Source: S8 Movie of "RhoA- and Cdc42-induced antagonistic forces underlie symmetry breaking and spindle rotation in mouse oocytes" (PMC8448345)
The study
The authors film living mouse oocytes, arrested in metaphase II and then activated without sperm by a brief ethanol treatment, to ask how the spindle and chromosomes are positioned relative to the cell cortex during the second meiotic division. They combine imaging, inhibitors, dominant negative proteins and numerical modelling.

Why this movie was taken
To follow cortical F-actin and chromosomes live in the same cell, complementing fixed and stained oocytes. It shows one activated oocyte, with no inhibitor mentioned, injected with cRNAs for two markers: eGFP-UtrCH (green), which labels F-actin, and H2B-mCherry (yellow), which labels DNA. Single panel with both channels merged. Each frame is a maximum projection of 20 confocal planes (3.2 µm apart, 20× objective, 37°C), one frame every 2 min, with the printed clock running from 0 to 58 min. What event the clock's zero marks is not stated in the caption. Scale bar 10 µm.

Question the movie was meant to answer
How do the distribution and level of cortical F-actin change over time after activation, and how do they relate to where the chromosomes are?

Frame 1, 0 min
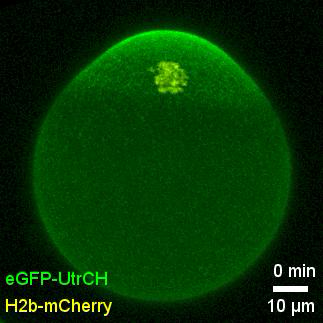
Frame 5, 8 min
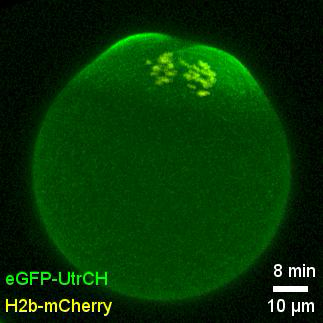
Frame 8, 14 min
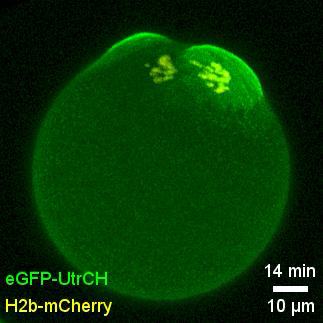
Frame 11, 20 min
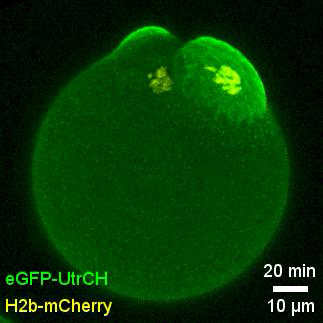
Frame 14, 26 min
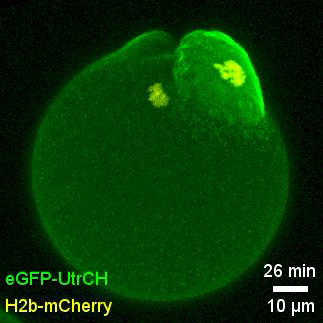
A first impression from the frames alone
The polar body set leaves the original actin cap, and the losing set keeps the original peak. The single UtrCH cap is brightest at the apex over the chromatin at 0 min. After separation, the nearly still set remains under that apex and its narrow rim is at least as bright as the other rim at 8 to 10 min. The set that moves away along the cortex, onto a flank with less rim signal at first, builds a broader UtrCH field and becomes the polar body set. A simple rule that the set with the stronger starting cap wins would predict the reverse. Inference: newly recruited or wider actin, or freedom to move, may decide the outcome better than initial peak intensity. Projection and edge-on brightening of the apex could exaggerate the initial difference.

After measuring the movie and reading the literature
Losing chromatids' actin rim briefly matches the winner's
In one mouse egg the actin cap splits near its middle, and for about three frames the rim over the chromatids that stay inside peaks 10-15% higher than the rim over those expelled, a small difference in one flattened view that does not show how the outcome is decided.

The tests this claim needs most cannot be run: cap actin in 3D, and many oocytes with an actin marker. There is one actin movie, as a maximum projection. The test that could be run elsewhere, early movement of the chromatids, came out against a rule: the future polar body set moved clearly more in 2 of 5 other oocytes, equally in 1, less in 2.

Seen. As the chromatids separate in this activated mouse egg, the single actin cap over them splits into two. One becomes the polar body cap; the other collapses. The losing rim has the higher peak in three frames, 198 v 180 grey levels at 4 min to 212 v 186 at 8 min, and the two are about equal from 10 min, without meaningful clipping. The losing set is nearly still in projection until about 18 min while the winner moves about 10 µm.

Not seen is a losing set that inherits the apex. The cap is centred near +3 degrees, the chromatin lies at +4 to +6, and the furrow cuts in at +4 to +6, so the cap is cut near its middle. Nor is there a robust starting lead. The losing/winning ratio of integrated rim signal straddles 1 at 0-4 min, is 1.03-1.23 at 6 min, straddles 1 at 8 min and is below 1 from 10 min; just inside the rim it is below 1 from 6 min.

The view probably adds to the contrast. Sister sets should hold equal DNA, but the winner's H2B signal in S8 is 1.36-1.63 times the loser's at 8-10 min, against 0.86-1.07 in four other projected oocytes. I infer a tilted spindle with the winning cap seen more face-on. Two measurements go against a strong version: at 4 min, when the rim lead is already present, the H2B ratio is 0.95, and the projected set separation is only slightly short of S6 and S7. So I do not call the rim lead itself an artefact.

The paper already gives the frame. It plots actin over both sets as nearly equal at first, with the outward side leading before rotation (Fig 4C). It tests set-to-cortex distance in 70 oocytes and finds the future polar body set closer in 76.4% (Fig 7F), leaving exceptions. Its fixed anaphase oocytes also show two caps of unequal peak (S4 Fig). Earlier work reports N-WASP symmetric over both sets, later only on the polar body side.

What is left is a small, short rim-peak difference in one oocyte. Whether total or wider actin, rather than peak, predicts or causes the outcome is untested here.

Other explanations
1. The losing set truly starts under stronger cortical actin and is overtaken (about 15%). For: rim peak lead in 3 frames; rim integral above 1 at 6 min in all settings. Against: one oocyte, inner zone opposite by 6 min, integrals before the split straddle 1. 
2. Early displacement decides (about 5%). For: S8, S6 late, S7 control. Against: S1 (winner 2.0 v loser 6.8 µm) and S6 early (3.9 v 4.8); S2 about equal (10.7 v 9.2). With S8, 3 of 6 in favour. Projected paths can also include whole-cell turning; S1 is one confocal plane. 
3. Wider or newly recruited actin decides: in S8 width and inner signal favour the winner before the losing set moves inward at about 18 min, so order is compatible; cause untested, n = 1, and the face-on view could inflate it. 
4. Saturation or scaling: not for the rim (0-2 clipped pixels to 14 min, background 62-65). 
5. Paper's distance rule (winner closer at start): not resolved; 2D in/out distances 12.4/11.9, 11.2/10.5, 9.9/10.1, 9.2/9.7 µm at 4-10 min.

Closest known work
Nearest: PMC8448345 (opened, source): same event and movie; F-in and F-out plotted, set-to-cortex distance tested as predictor in 70 oocytes. Left as new: only the brief higher rim peak on the losing side in one oocyte, and the untested question of peak against total cap actin as predictor. 
PMC3690527 (opened, passages): N-WASP symmetric over both sets, later only in the polar body protrusion (n = 10-12); Cdc42-GTP in both protrusions; no prediction of the winner in the passages read. 
PMC3179692 (opened, passages): cap protrusion plus unilateral furrow rotate the spindle; no cap comparison in the passages read. 
PMC7112937 was tried from memory and is not in the open collection, so not checked.

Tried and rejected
Rim mean in a mask band was noisy because the mask edge includes blur; replaced by edge-following profiles and checked over furrow angles and baselines. My first draft called the finding a projection artefact at 80%; withdrawn after a check, because the H2B inequality is absent at 4 min and set separation is only slightly short. Threshold-based H2B ratios (up to 3.6) exaggerated the inequality; fixed apertures give at most 2.23. S1 was dropped from the H2B comparison as a single plane. First S6 tracking picked up labels; redone. Side of the winner is uninformative: it is on the right in every untreated oocyte viewed, presumably by display choice.

